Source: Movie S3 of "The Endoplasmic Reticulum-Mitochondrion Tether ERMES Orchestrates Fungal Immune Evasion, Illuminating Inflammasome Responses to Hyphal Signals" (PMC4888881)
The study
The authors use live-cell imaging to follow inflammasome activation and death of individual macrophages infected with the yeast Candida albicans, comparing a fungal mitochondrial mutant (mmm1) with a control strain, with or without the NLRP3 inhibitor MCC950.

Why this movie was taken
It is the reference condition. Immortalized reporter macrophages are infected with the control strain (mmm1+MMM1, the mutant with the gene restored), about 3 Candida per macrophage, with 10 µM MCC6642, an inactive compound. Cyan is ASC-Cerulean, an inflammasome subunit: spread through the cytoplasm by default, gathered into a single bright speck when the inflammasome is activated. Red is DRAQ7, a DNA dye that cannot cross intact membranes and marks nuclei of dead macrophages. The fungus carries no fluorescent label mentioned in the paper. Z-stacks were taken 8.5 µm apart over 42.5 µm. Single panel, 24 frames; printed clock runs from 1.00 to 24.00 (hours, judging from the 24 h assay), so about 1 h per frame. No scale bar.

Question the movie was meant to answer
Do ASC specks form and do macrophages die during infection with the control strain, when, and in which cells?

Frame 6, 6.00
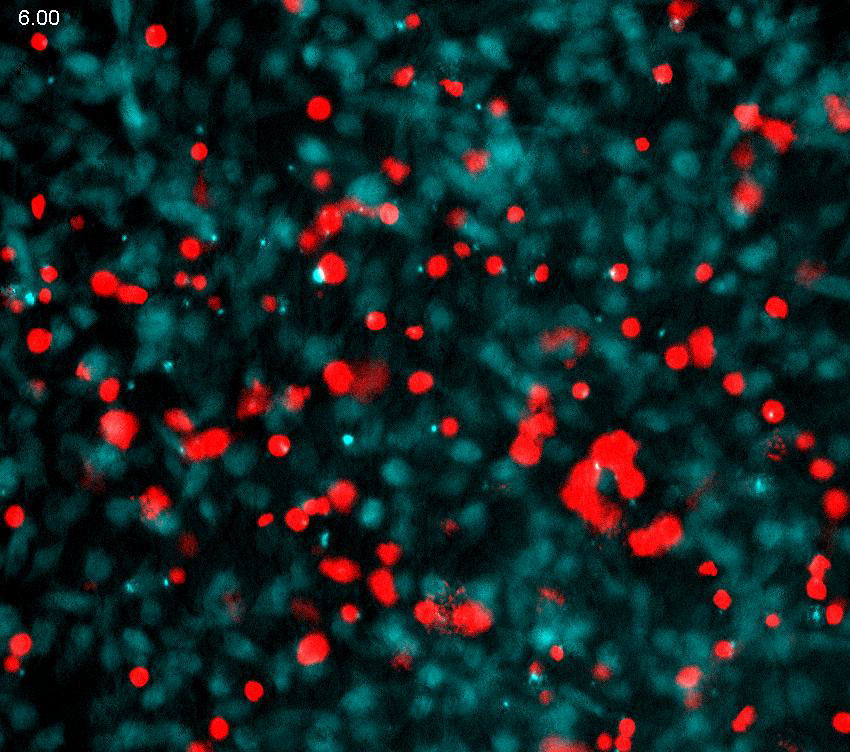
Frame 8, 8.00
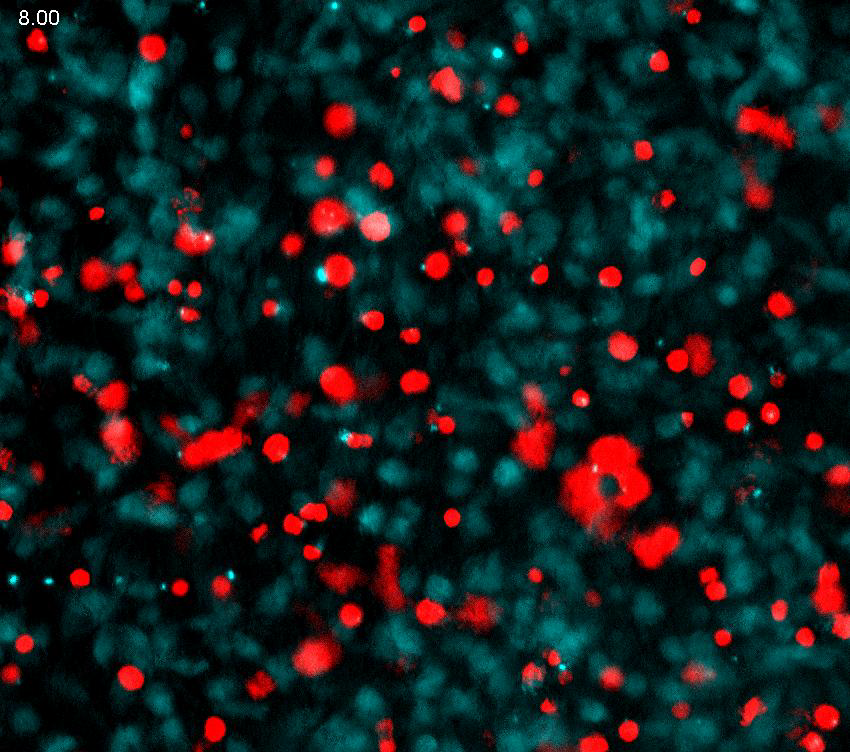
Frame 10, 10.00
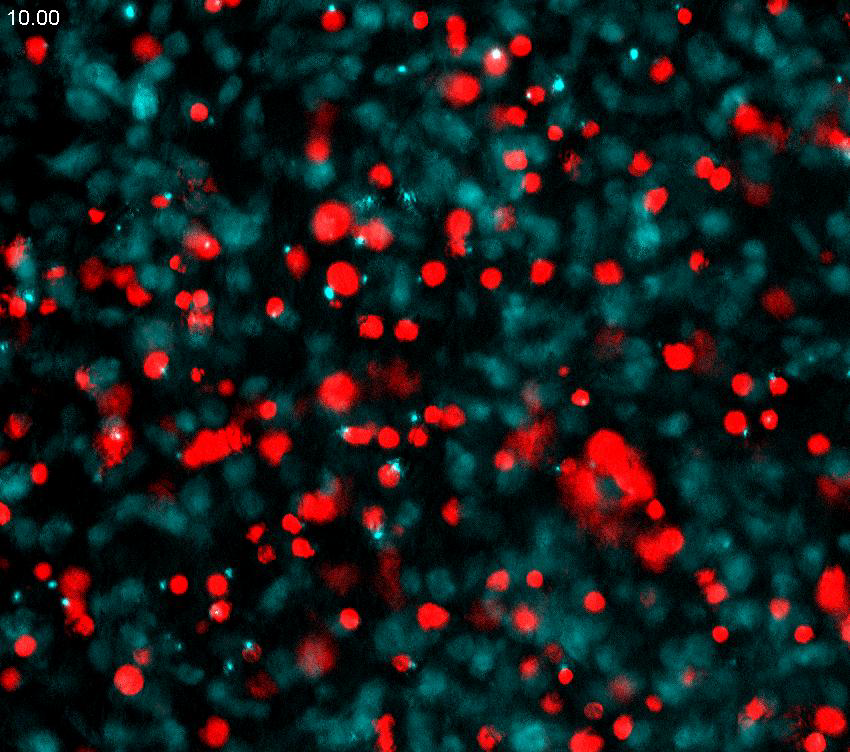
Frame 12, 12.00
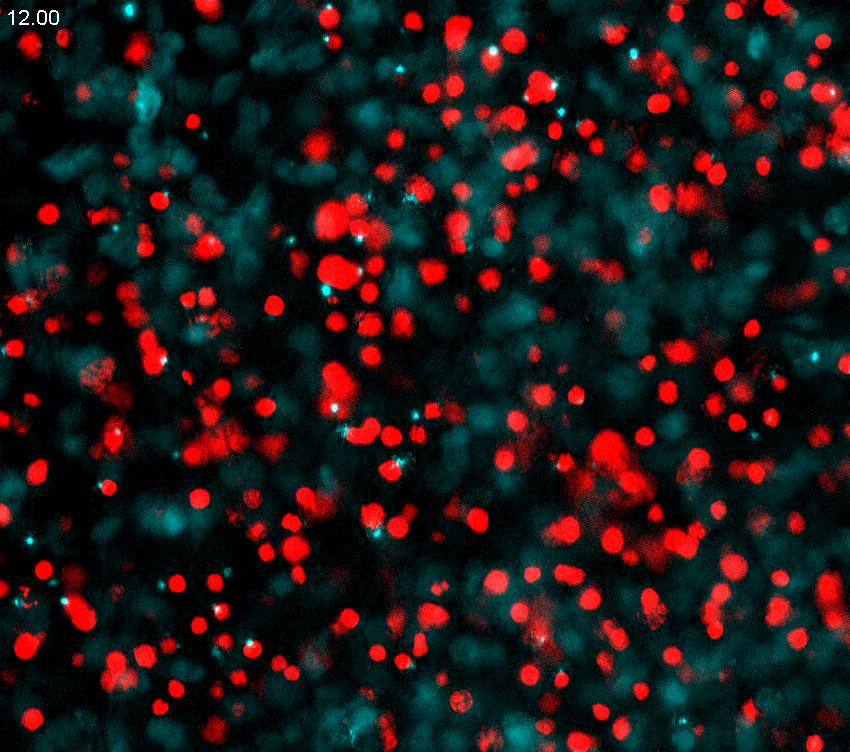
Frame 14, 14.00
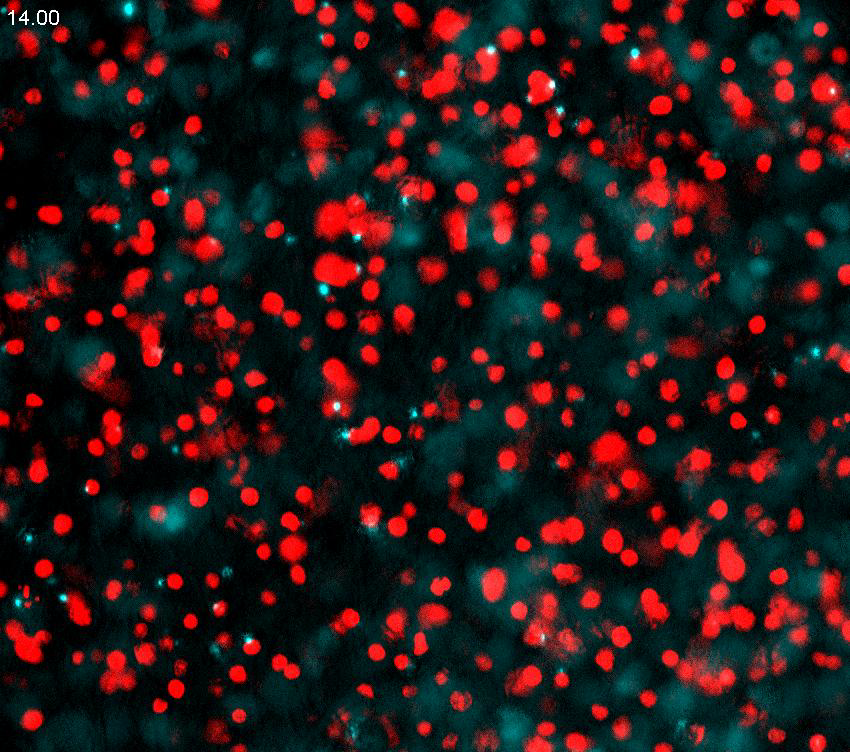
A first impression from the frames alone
A synchronized burst of ASC specks comes just before mass death, then speck formation nearly stops as death accelerates. Seen: roughly 20 lasting specks appear between hours 9 and 10 across separate parts of the layer. DRAQ7-positive nuclei climb steeply from hours 11 to 13, with few new specks. Inference: a shared stress, such as glucose loss or fungal toxin, may first trigger NLRP3 and then kill cells or disable them before ASC can assemble. Falling ATP or loss of soluble ASC could close the activation window. The early and late death phases would then be two outcomes of one rising stress rather than independent routes. Hourly frames could miss brief specks, and speck-competent cells may simply have been used up.

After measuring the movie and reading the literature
Inflammasome burst at hour 10, then mass death
In one movie, about 16 to 21 macrophages light up the inflammasome within a single hour, just before most of the layer dies with few new signals; the source paper already reports the peak at 10 hours and the stop that follows, and a 2020 paper using the same reporter cells describes a late wave triggered by glucose starvation.

What cannot be tested comes first: nothing in these movies reports glucose, ATP or whether a surviving cell could still form a speck. Cause and mechanism are therefore inference, and this condition has one movie.

The pattern is seen. Lasting new ASC specks arrive at about 6 per hour in hours 3-9, then 21 at hour 10 (16 after the strictest filter), then 7, 3, 0, 1, 1. Because the baseline is uneven, with 13 at hour 4, the fair p is 7e-4. Reference specks keep brightness and width between frames 9 and 10, so this is not a refocus. Dead nuclei rise from 130 at hour 10 to 275 at hour 14. In hours 12-16 there are 5 new specks where about 15 would be expected from the remaining cells at the ordinary rate (p = 0.003). Specks do dim later; implanted median-brightness specks dimmed equally were still found at 98-100%, but faint ones were missed about half the time or more. The burst is not centred on the oversized speck.

Other movies separate the two events. With MCC950 the frame-10 burst is absent (0 new), yet 66 dead nuclei at hour 10 become 343 by hour 17. In that movie late death does not need specks. This permits one stress with two outcomes, but also two routes starting together. In the mmm1 movie specks form through hours 13-17, so the clock alone does not stop them. That movie also counts against me: the paper says mmm1 does not trigger phase 2, so a late surge need not mean phase II. And only 10 of 21 burst specks gained a nearby red nucleus in the same or next frame.

The source paper states the peak at 10 h and that 'inflammasome activation stopped', plots both humps in Fig. 3E, and draws late inflammasome-independent death in Fig. 6A. A 2020 paper with the same reporter assay describes a second, NLRP3-dependent wave from glucose starvation, at the start of phase II death but not causing it. Its SC5314 wave at MOI 6 is mostly early, a difference from this movie. I put the glucose reading at about 65%.

What is left is small: new specks per surviving cell fall during the death wave. Faster killing, loss of susceptible cells, energy failure and missed brief specks all remain open. The finding is a correct reading of a reported result, and I score it low.

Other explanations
1. Focus, display or detection change: about 3% for the burst, about 10% as a contributor to the stop. For: faint detections also rise at frame 10 in S4 (13 to 55), and reference specks dim later. Against: the S4 detections do not last; reference specks unchanged at frames 9-10; implanted median specks are recovered at 98-100%.
2. Hyphal or cell-wall signal reaching a threshold (the source paper's model): about 25%. For: mmm1 surge late without phase 2. Against: does not itself explain the coincidence with phase II onset or the stop.
3. Susceptible cells used up, as part of the stop: about 30%. For: paper estimates about 22% ever have a speck by 10 h. Against: over 30% hold specks in mmm1 infection, but that is another fungus.
4. Falling ATP or soluble ASC closes the window: about 20% as main cause of the stop. Diffuse cyan area is still 0.41 at h10, 0.30 at h13, 0.20 at h16, so ASC is present in cells that do not form specks; this speaks against simple ASC loss. No energy readout.
5. Short-lived specks missed by hourly frames: about 20% contribution to the stop. The paper says some are lost shortly after death. Cannot be tested here.

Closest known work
PMC4888881 (source, opened): same movie; peak at 10 h, stop, and NLRP3-independent late death all stated. Not given in the passages read: reason for the dip and second hump, or rate per surviving cell.
PMC7433900 (opened), nearest other paper: two temporally distinct activation events; the second from glucose starvation, with NLRP3, at the start of Phase II death but not causing it. Same reporter cell type and assay; differs in strains and MOI, and its SC5314 MOI 6 wave is mostly early. Does not, in what I read, test why specks stop.
PMC6189146 (opened at passages): candidalysin triggers NLRP3 and also inflammasome-independent lysis; damage slow to 10-12 h then fast. No speck time course in the passages read.
PMC8566762 (abstract only): specks and inflammasome function can be separated; not Candida.
Left as new: only the fall in new specks per surviving cell.

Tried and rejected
Refocus at frame 10; restarts of moving specks (16 of 21 remain); threshold dependence; late loss of sensitivity for median specks (faint ones remain possible); spread from the oversized speck; late death driven by specks (S4). First script failed. Threshold 12 is dominated by noise, but also falls late. S1 and S2 not opened: BMDMs without ASC-Cerulean. Survivor counts use the frame-24 nuclei as denominator, with merged nuclei and some fading after h20, so rates are approximate. S6 late new counts are less reliable (bright whole cells, segmentation).

